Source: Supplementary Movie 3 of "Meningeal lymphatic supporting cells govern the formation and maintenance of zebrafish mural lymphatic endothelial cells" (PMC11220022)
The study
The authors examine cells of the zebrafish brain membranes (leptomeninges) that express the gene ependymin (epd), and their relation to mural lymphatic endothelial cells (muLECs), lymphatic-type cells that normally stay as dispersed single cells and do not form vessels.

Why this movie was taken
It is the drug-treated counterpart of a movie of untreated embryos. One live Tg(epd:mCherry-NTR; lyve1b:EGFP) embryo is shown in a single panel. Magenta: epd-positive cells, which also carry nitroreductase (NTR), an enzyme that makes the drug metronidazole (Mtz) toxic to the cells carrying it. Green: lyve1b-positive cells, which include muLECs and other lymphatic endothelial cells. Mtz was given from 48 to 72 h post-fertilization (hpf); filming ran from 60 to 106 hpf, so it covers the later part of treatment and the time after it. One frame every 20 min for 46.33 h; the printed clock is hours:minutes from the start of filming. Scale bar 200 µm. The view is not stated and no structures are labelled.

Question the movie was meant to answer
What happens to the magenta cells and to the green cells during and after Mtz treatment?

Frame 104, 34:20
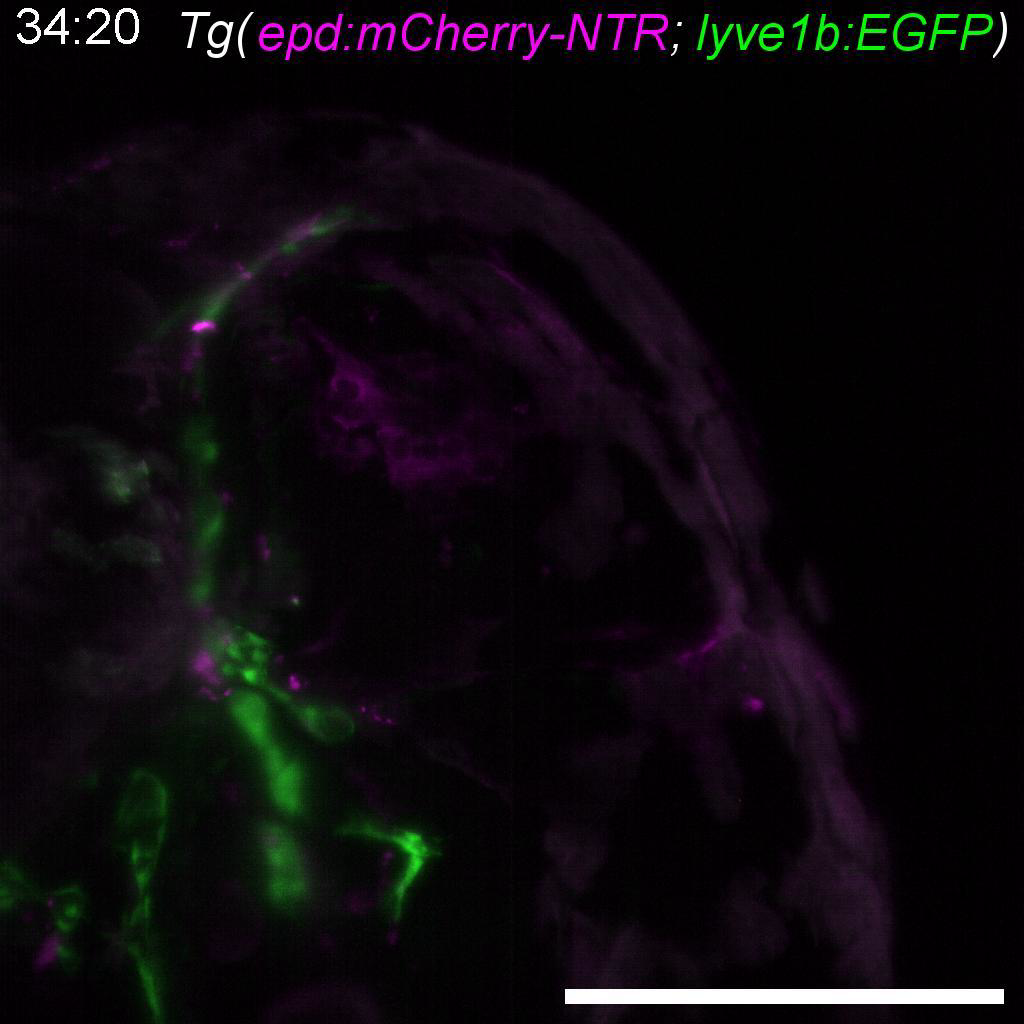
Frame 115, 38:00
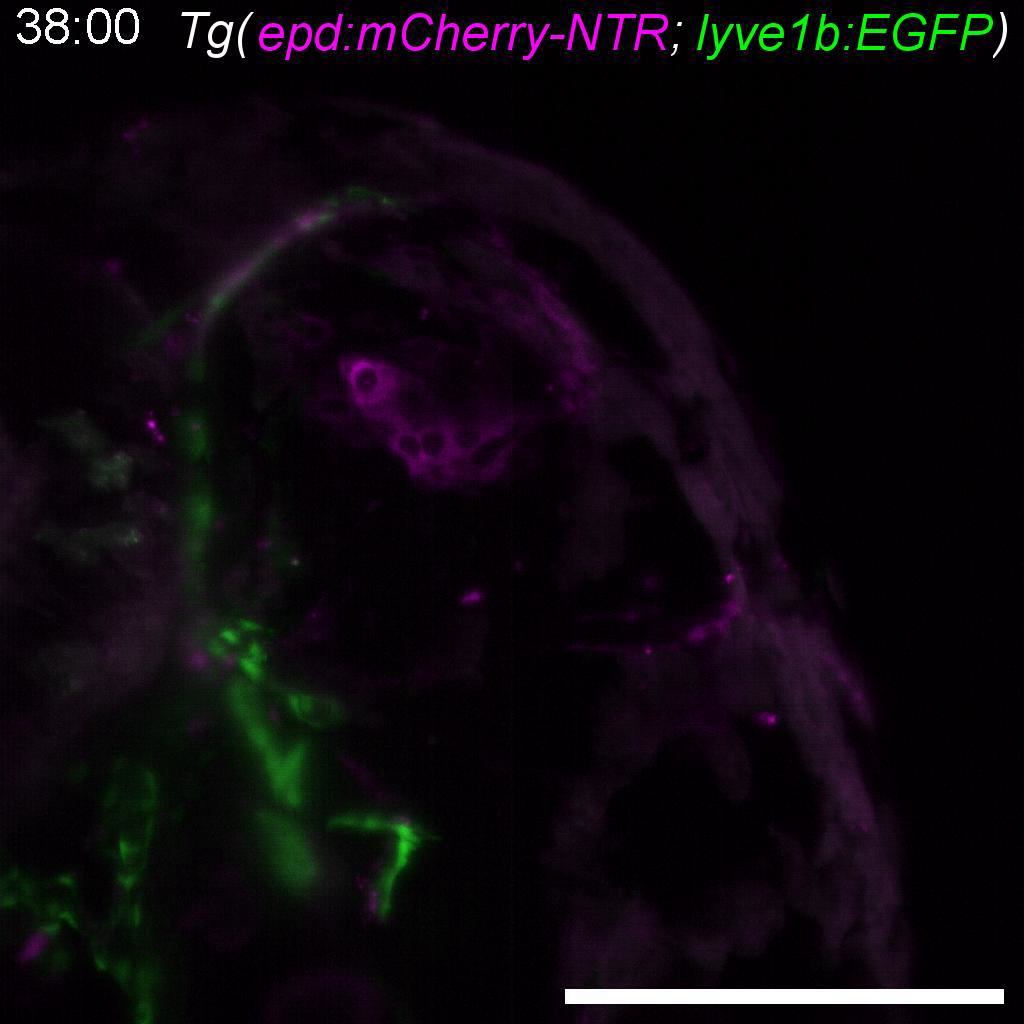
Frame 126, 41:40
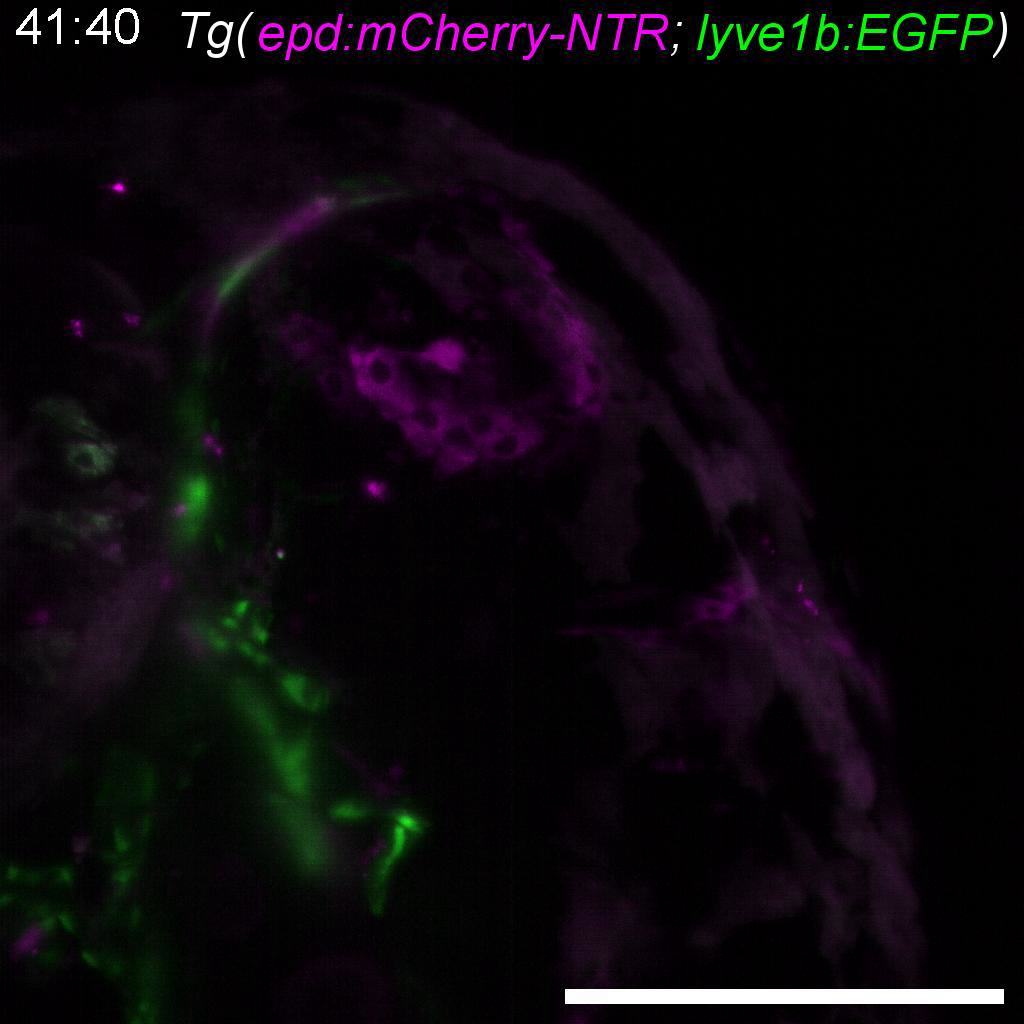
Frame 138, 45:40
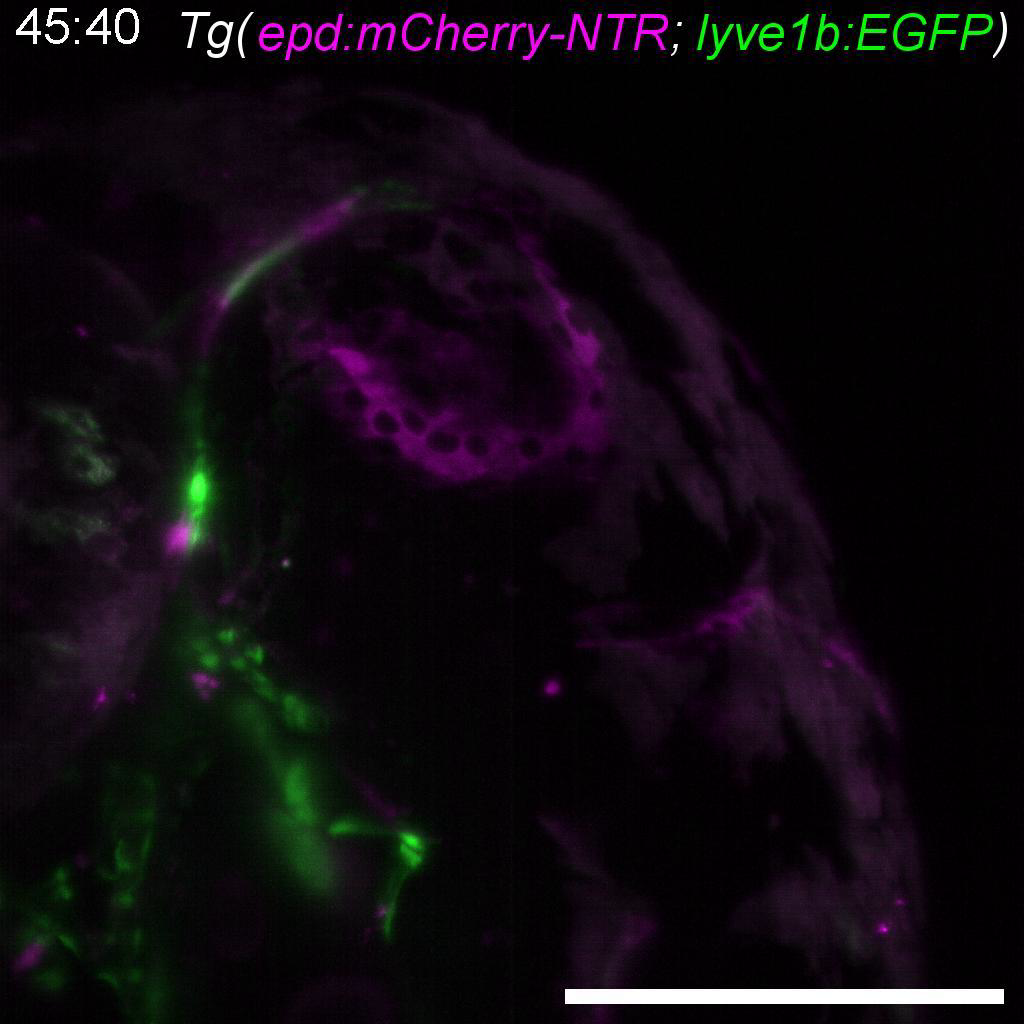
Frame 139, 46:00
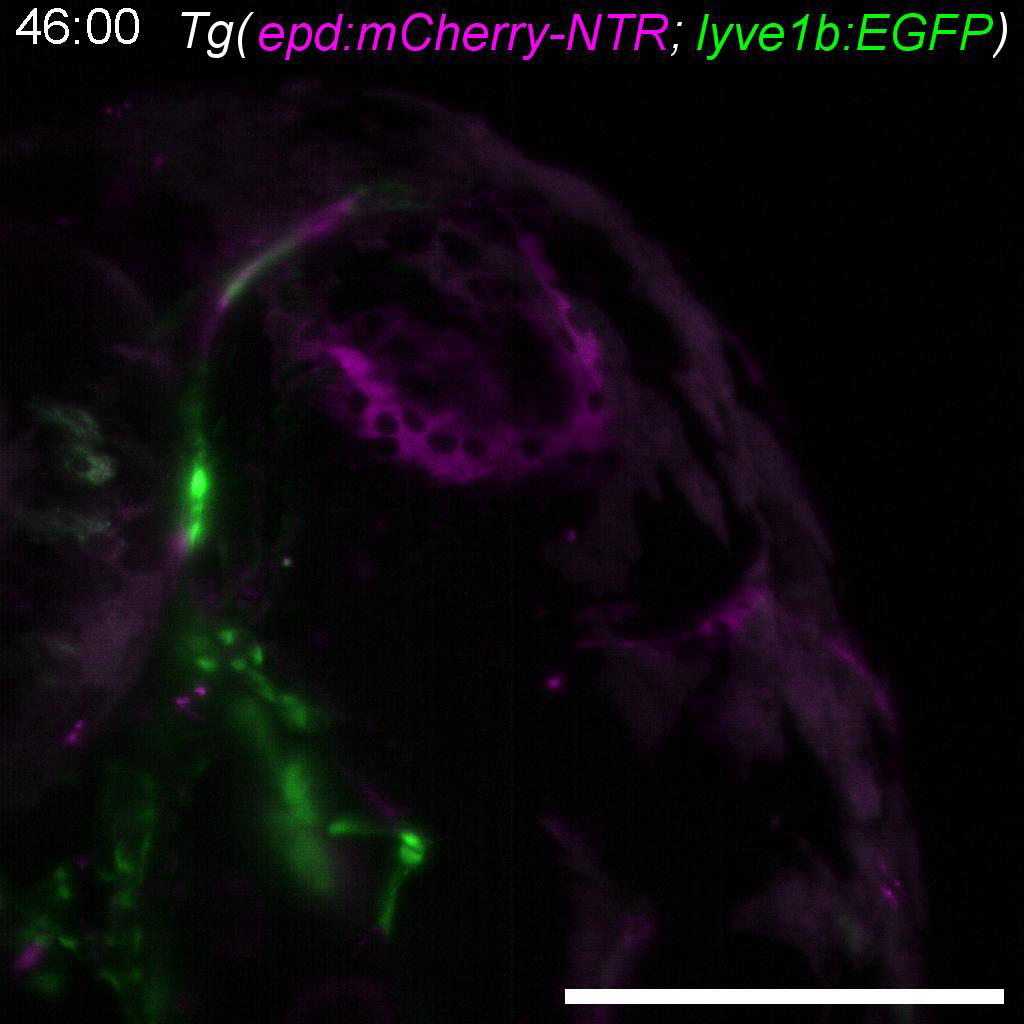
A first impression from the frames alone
Smooth overlap of epd and lyve1b signal along one rim cell: a candidate mixed-identity cell or a very tight cell pair. Seen: from about 34:20 the rim segment looks pale because EGFP and mCherry run along the same thin arc, most clearly at 37:00. By 41:40 a mostly mCherry stretch lies between the bright EGFP segment and the separate leading cell. The overlap is smooth and drawn out, unlike the beaded debris elsewhere. Inference: an epd-positive cell may be growing in close contact along the lyve1b-positive cell, or one cell may briefly express both reporters. It coincides with the only exit along the rim. Overlap in depth is the simplest alternative.

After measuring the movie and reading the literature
Supporting-cell film returns along a lymphatic strip
In one fish embryo, about 19-21 hours after a cell-killing drug was due to be removed, a smooth film of supporting-cell signal appeared along a strip of lymphatic-type signal already lying on the brain's edge; it most simply looks like the normal wrapping coming back, though a cell of mixed identity is not excluded.

What cannot be tested comes first: the movie is a 2D view of one embryo, without nuclei or depth, so contact and cell identity are inferred.

Epd-positive cells are killed by the drug, leaving bright round debris near the rim of the dome. A strip of lyve1b signal, probably muLECs, lies on that rim. It later turns pale because magenta runs smoothly along it. The first reader proposed a mixed-identity cell or a tight pair.

The pale arc is real. The main segment had EGFP 41 and mCherry 9 at frames 70-79, then EGFP 61 and mCherry 45 at frames 126-137. The more than threefold rise in ratio rules out bleed-through. Green was present in 33 of 34 frames before the film. Film appears from about frames 95-101, about 19-21 h after the planned end of treatment, which is taken from the schedule and not visible.

A pair is favoured over a mixed cell. Late in the movie 75 of 195 arc bins are magenta without green, the region behind the segment has a ratio at least five times the segment's in 13 of 13 frames, and the region ahead more than twice in 13 of 20. Within the segment the two signals correlate weakly, median 0.26, negative in 14 of 39 frames. The untreated embryo shows similar pale arcs, and the paper finds epd RNA around muLECs, not in them.

Some results go the other way. Early magenta gain was larger where green had been, with r = 0.49 and 0.65, and almost no shifted control matched it. This would fit a mixed cell, or a film that favours green cells. It is lost by frames 126-137. I therefore put separate, closely apposed cells at 78% and a mixed cell at 12%.

The mildly interesting part is order: the paper describes epd tracks first and muLECs second, while here green precedes film. But magenta inside the dome starts rising earlier than on the rim, so a general return of epd expression is enough. The authors told reviewers that epd cells recover gradually in some larvae. Fig. 4k shows a faint rim arc at two days after treatment, whereas Supplementary Fig. 6e shows no obvious epd signal and 6h only faint dome signal, so return varies.

This is best filed as normal wrapping being restored in one embryo, a new case of a known kind. Single-plane stacks with nuclear labels in several washed-out embryos would decide.

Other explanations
1. One cell briefly expressing both reporters (about 12%). For: shared centre line and 14 px width in the segment late, and early mCherry gain tracking prior EGFP. Against: unequal ends later, weak within-segment correlation, the paper's RNA and nuclear data in untreated fish. Those data do not test ablated fish.
2. Two cells overlapping only in projection, without contact (about 8%). For: 2D panel, projection not stated. Against: both follow the same curve to within 1-2 px. Cannot be excluded here.
3. Uptake of mCherry debris by the green cell (about 1%). PMC12047863 reports mCherry vesicles in FGPs/muLECs after ablation. Against: the film is smooth and extends beyond green. Fits dots, not the film.
4. Bleed-through, autofluorescence or focus (about 1%). R/G rises over threefold in the same segment; tissue glow rises only slightly (upper-left tissue 11.5 to 16.5, right skin 16.2 to 23.8, frames 78 to 138, against segment mCherry 15.7 to 58.1). Slow focal drift is not fully excluded.
Survivors re-brightening versus new epd cells is a sub-question that this movie cannot settle.

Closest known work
Nearest: PMC11220022 (source, opened): same close wrapping without ablation, and the authors' reply that epd cells recover in some larvae. Left as new: in one embryo, timing (about 19-21 h after planned washout) and the order, lyve1b signal present before film.
PMC12047863 (opened in part): epd-positive barrier cells surround FGPs/muLECs; ablation causes FGP loss, mislocalisation and debris uptake. No return of epd cells in the passages read.
PMC13565364 (opened by keyword; only the reference list matched).
PMC6989586, PMC8067019, PMC11561233, PMC9042226, PMC7644104: not opened, abstract openings only.

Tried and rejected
MCherry-EGFP offset as a layering test: registration error is as large. Whole-box overlap in the treated movie: 0.80-0.90 even before the film, so uninformative. Whole-arc correlation: -0.03 to 0.77, debris-sensitive. Automatic onset failed in 2 of 7 sectors. A lasting preference of the film for previously green arc: came out negative late. Claim that the front stretch stays mCherry-dominated: narrowed, 13 of 20 frames. Frame 140 dropped.

